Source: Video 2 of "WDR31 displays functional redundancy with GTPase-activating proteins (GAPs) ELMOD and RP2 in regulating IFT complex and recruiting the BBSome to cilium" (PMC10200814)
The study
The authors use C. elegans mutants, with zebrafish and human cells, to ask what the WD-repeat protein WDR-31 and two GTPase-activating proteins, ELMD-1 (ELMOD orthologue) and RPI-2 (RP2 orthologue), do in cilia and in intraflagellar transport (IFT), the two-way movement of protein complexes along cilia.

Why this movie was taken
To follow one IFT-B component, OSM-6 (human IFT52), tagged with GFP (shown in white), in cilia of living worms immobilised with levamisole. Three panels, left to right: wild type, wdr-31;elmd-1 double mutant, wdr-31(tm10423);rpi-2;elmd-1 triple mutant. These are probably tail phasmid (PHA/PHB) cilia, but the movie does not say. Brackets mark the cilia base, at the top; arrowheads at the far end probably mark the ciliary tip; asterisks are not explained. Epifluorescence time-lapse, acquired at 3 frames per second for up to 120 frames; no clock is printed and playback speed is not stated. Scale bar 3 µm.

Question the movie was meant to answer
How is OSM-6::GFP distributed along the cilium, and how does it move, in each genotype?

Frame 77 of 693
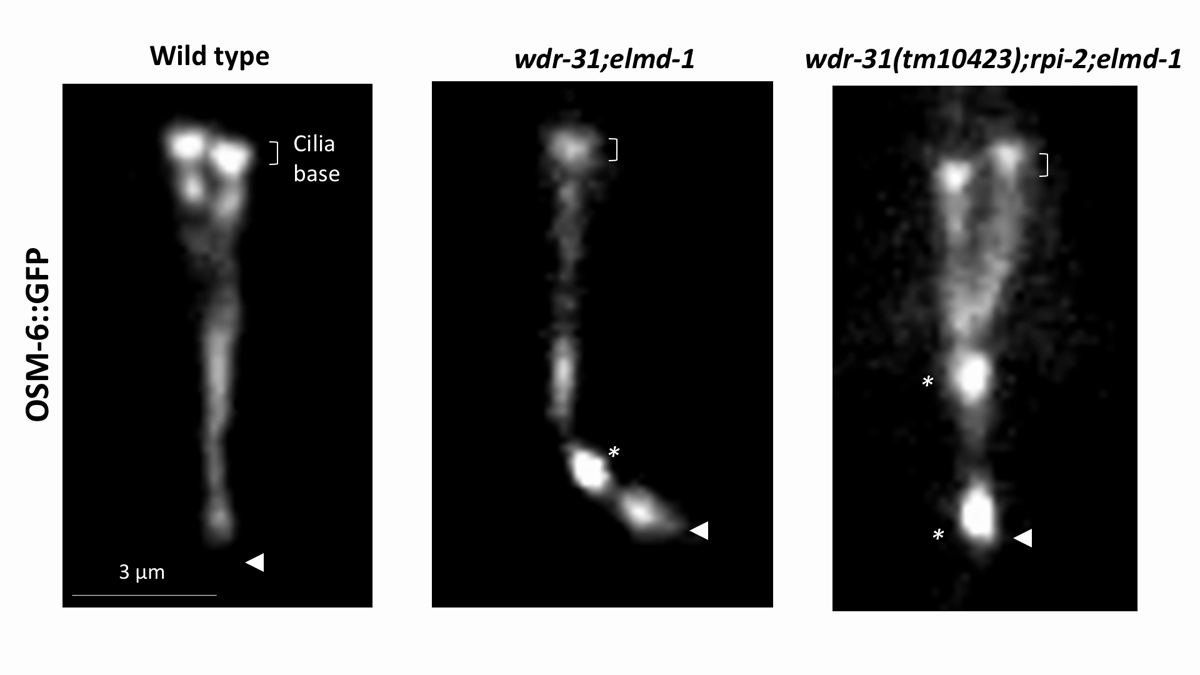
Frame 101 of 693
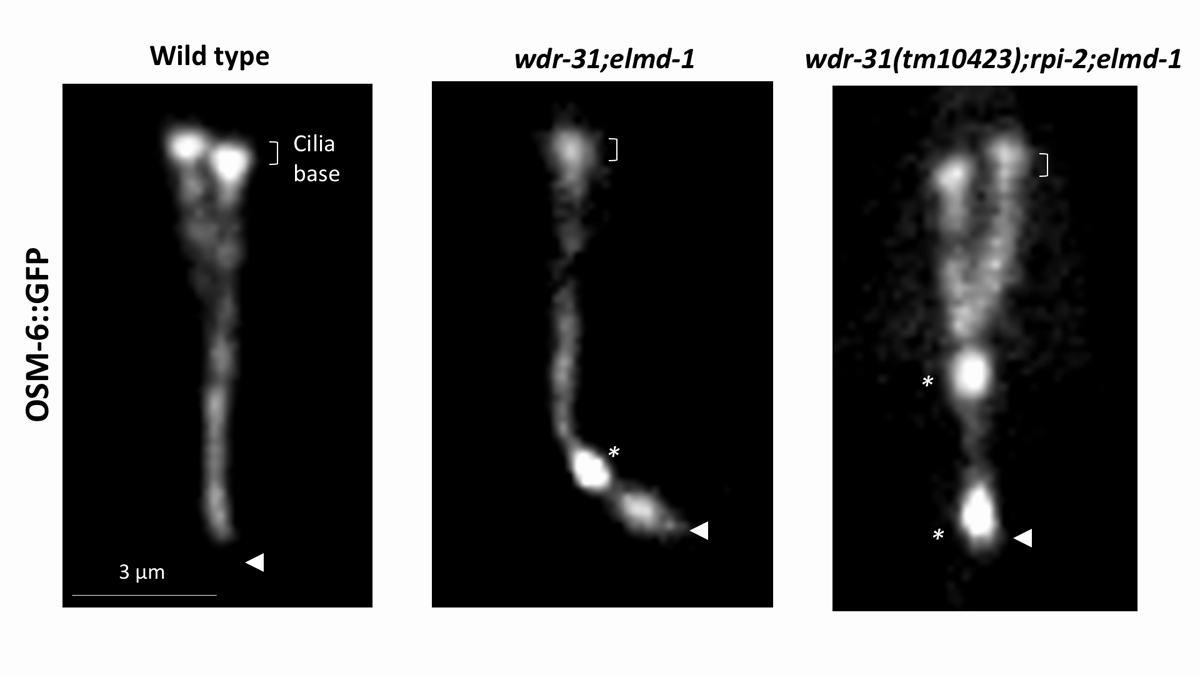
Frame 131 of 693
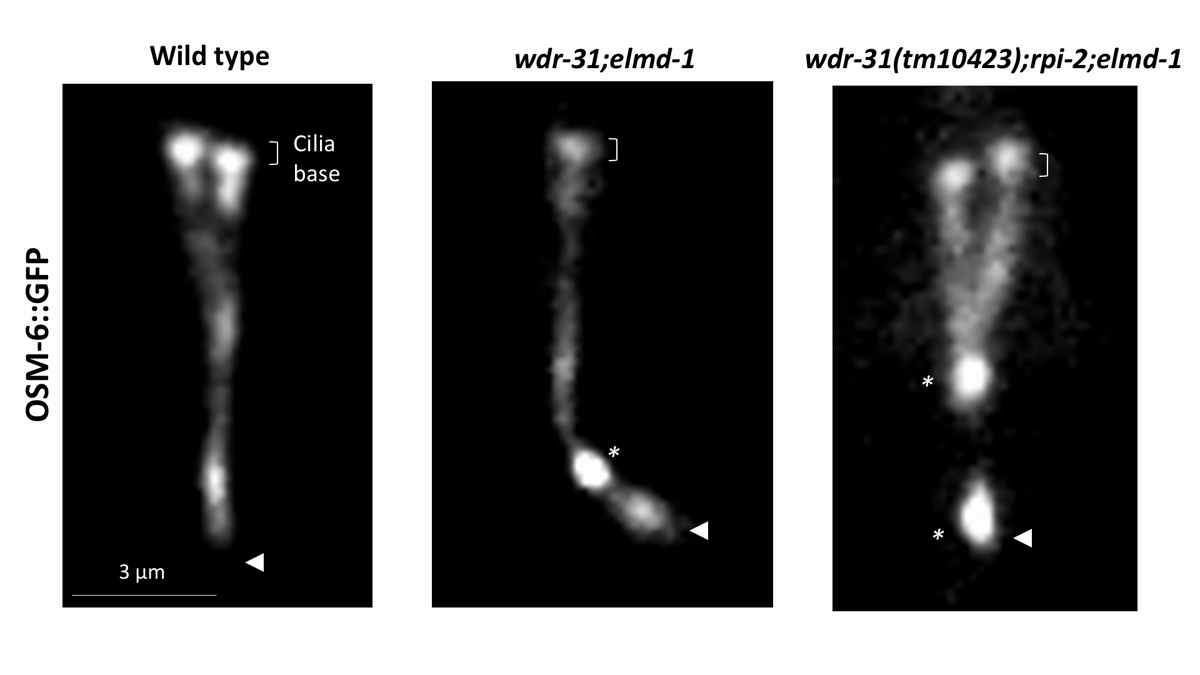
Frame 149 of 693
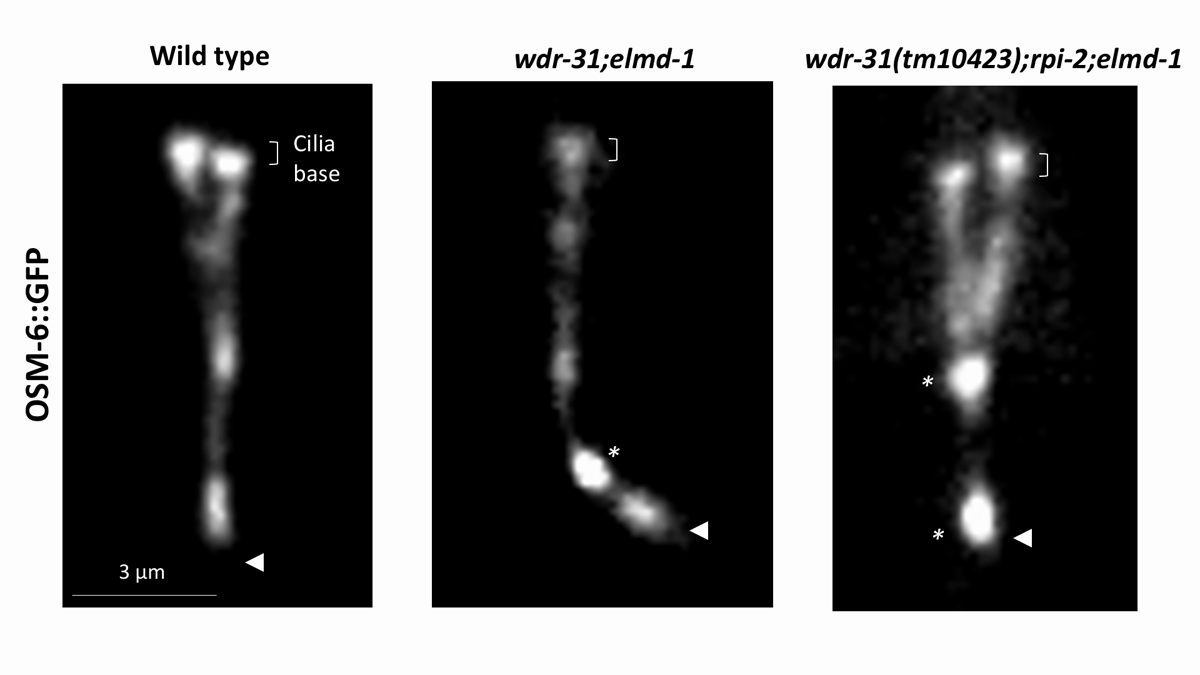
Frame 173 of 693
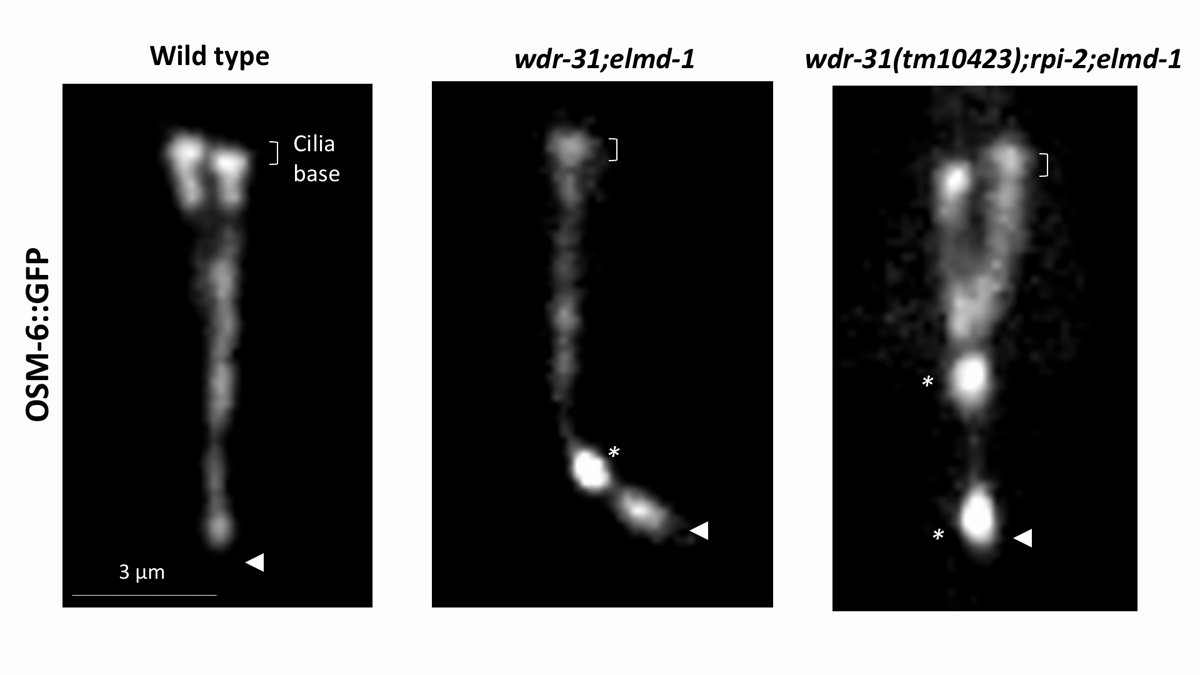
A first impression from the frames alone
The tip pool of the double mutant seems to hold or gain OSM-6 while the rest of the cilium bleaches. Seen: base and shaft dim strongly from start to end, but the distal pool looks grey and diffuse early (77-131) and brighter, sharper and spindle-shaped later (405, 537-677). At the restart (683) it is grey again. The notes called this pool unchanged, but it starts below display saturation, so its change can be read better than that of the clump. Inference: an unchanging pool should have dimmed, so IFT-B may be accumulating there within about 34 s, which would make retention a live net flux and not an old deposit. Main alternative: that end of the cilium drifts into focus, since the pool also looks narrower later.

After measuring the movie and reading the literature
Tip spot sharpens, but does not gain protein
In one recorded cilium of a mutant worm, a glowing spot near the tip looks brighter over time, but it also narrows and its total light falls slightly, so it is more likely coming into focus than collecting more transport protein; the focus explanation itself could not be tested directly.

The deciding test, a z-stack or raw unsaturated data, is not available, so the cause below is inferred. Everything concerns one cilium bundle in one recording.

In wdr-31;elmd-1 double mutants the IFT-B protein OSM-6 piles up near the cilium tip. The first reader saw the outer of two distal spots become brighter and sharper while the rest dims, and suggested live net accumulation.

The appearance is real. Over about 100 distinct frames (about 33 s at the stated 3 fps) the pool's fitted peak rises 1.28-fold (rho 0.93), while the base falls to about a third of its displayed signal. But a peak is not an amount. The pool narrows to 0.84 and 0.74 of its starting widths, and its fitted integrated light falls by 9-22 % over the four black levels tried. By the first reader's own criterion there is no absolute gain.

Focus is the likeliest cause. Blurring the late pool by about 8 pixels (0.2 um) and multiplying by 1.22 reproduces the early pool to 5-6 grey levels; scaling alone leaves 24. Dimming under a fixed black level cannot raise a peak. Worm cilium tips often lie off the focal plane of the rest. This does not prove focus: real compaction would pass the same test, the blur test had no positive control, and shaft and base need less blur, with the late base poorly fitted. Noise at matched brightness rises about 10 % in the pool but falls in clump and shaft, so a gain change is unlikely.

The contrast with the base is overstated, because the background is clipped to zero: its 73 % fall becomes 48 % with 40 grey levels restored. The clump is bleaching beneath saturation; its saturated area halves. One result stays against me: the pool loses less than clump or base. Arriving OSM-6 could do that, but so could export, tilt or clipping. Shaft brightness did not predict pool brightness, a weak test without positive control.

Of five other movies, one has a readable double-mutant tip pool (OSM-3, a different protein); it dims by 23 %. The saturated IFT-74 bulb shrinks. No second OSM-6 recording exists to test repetition.

The paper reports the accumulation in 82 % of 46 double mutants and shows it in Figs 5D and S8A; Fig 6F shows anterograde OSM-6 frequency unchanged and retrograde lowered. I found no tip intensity over time. Accumulation when retrograde transport fails is long known. I judge the brightening probably refocusing on a reported pool; a hidden net influx remains possible at about one in ten.

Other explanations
1. True compaction of the pool in place, about 15 %. FOR: narrower and brighter; not separated from focus by any test run. AGAINST: an isotropic blur suffices; pool, shaft and base all narrow (FWHM 26 -> 21, 19.1 -> 15.7, 34 -> 27), though floor clipping contributes in the dim ones.
2. Net IFT-B arrival (first reader), about 10 %. FOR: pool loses 9-22 %, clump 28-33 %, base 48-73 %. AGAINST: integral falls; no correlation of pool integral with distal-shaft brightness at lags 0-14 frames (|r| <= 0.13), but that test had no positive control and is weak. Base signal can fall through bleaching, export, focus or clipping, so it is no bleaching standard. Deciding test, FRAP of the pool, cannot be run.
3. Frame-by-frame contrast stretching, about 5 %. FOR: variance-to-mean at matched grey level rises about 10 % in the pool (0.90 -> 0.99; low bin 1.75 -> 1.97). AGAINST: it falls in the clump (1.10 -> 0.87; 2.14 -> 2.05) and shaft (3.18 -> 3.04) of the same panel; base and clump dim. The test is rough after resampling and compression.
4. Black-level clipping alone: exaggerates base and shaft loss; cannot raise the peak.

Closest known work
Nearest: PMC10200814 (source, opened in passages): same genotype, protein and pool, as static accumulation; what differs is only the apparent brightening, which I judge an imaging effect, so nothing established is left as new.
PMC3112216 (opened in passages): cites che-3 worm mutants, IFT particles accumulate at the tip when retrograde IFT fails; different gene, no within-recording gain.
PMC5662288 (opened in passages): Chlamydomonas tip turnaround, trains accumulate at the tip and leave within seconds; other organism, normal turnover.
PMC5331336 (opened in passages): worm IFT dynein; tip often out of focal plane.
PMC8492061 (opened in passages): IFT imbalance gives local accumulation and tip ectosomes; no IFT-B tip time course in the passages read.
Not opened, search results only: PMC6848114 (ERICH3 loss, IFT-A/B at tip), PMC8500422 (ICK mutants, IFT at bulged tips).

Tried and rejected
Saturated clump as bleaching standard: only clip-aware fits usable. Display sums alone: biased by the zero floor. Clump edge slope in a check discarded: constant 36.3 probably came from the printed asterisk. Movie 4 boxes in a check misplaced and redone; its pool box was cut to avoid the arrowhead, but some white pixels remained (max 255). Movie 4 triple tip p99 (constant 172) probably annotation, unused. Five-movie load failed (memory). Main-movie triple mutant clumps are saturated (sums to 0.78-0.83) and cannot test a gain. Wild-type tip signal fluctuates (0.52-1.0) and is no bleaching standard.

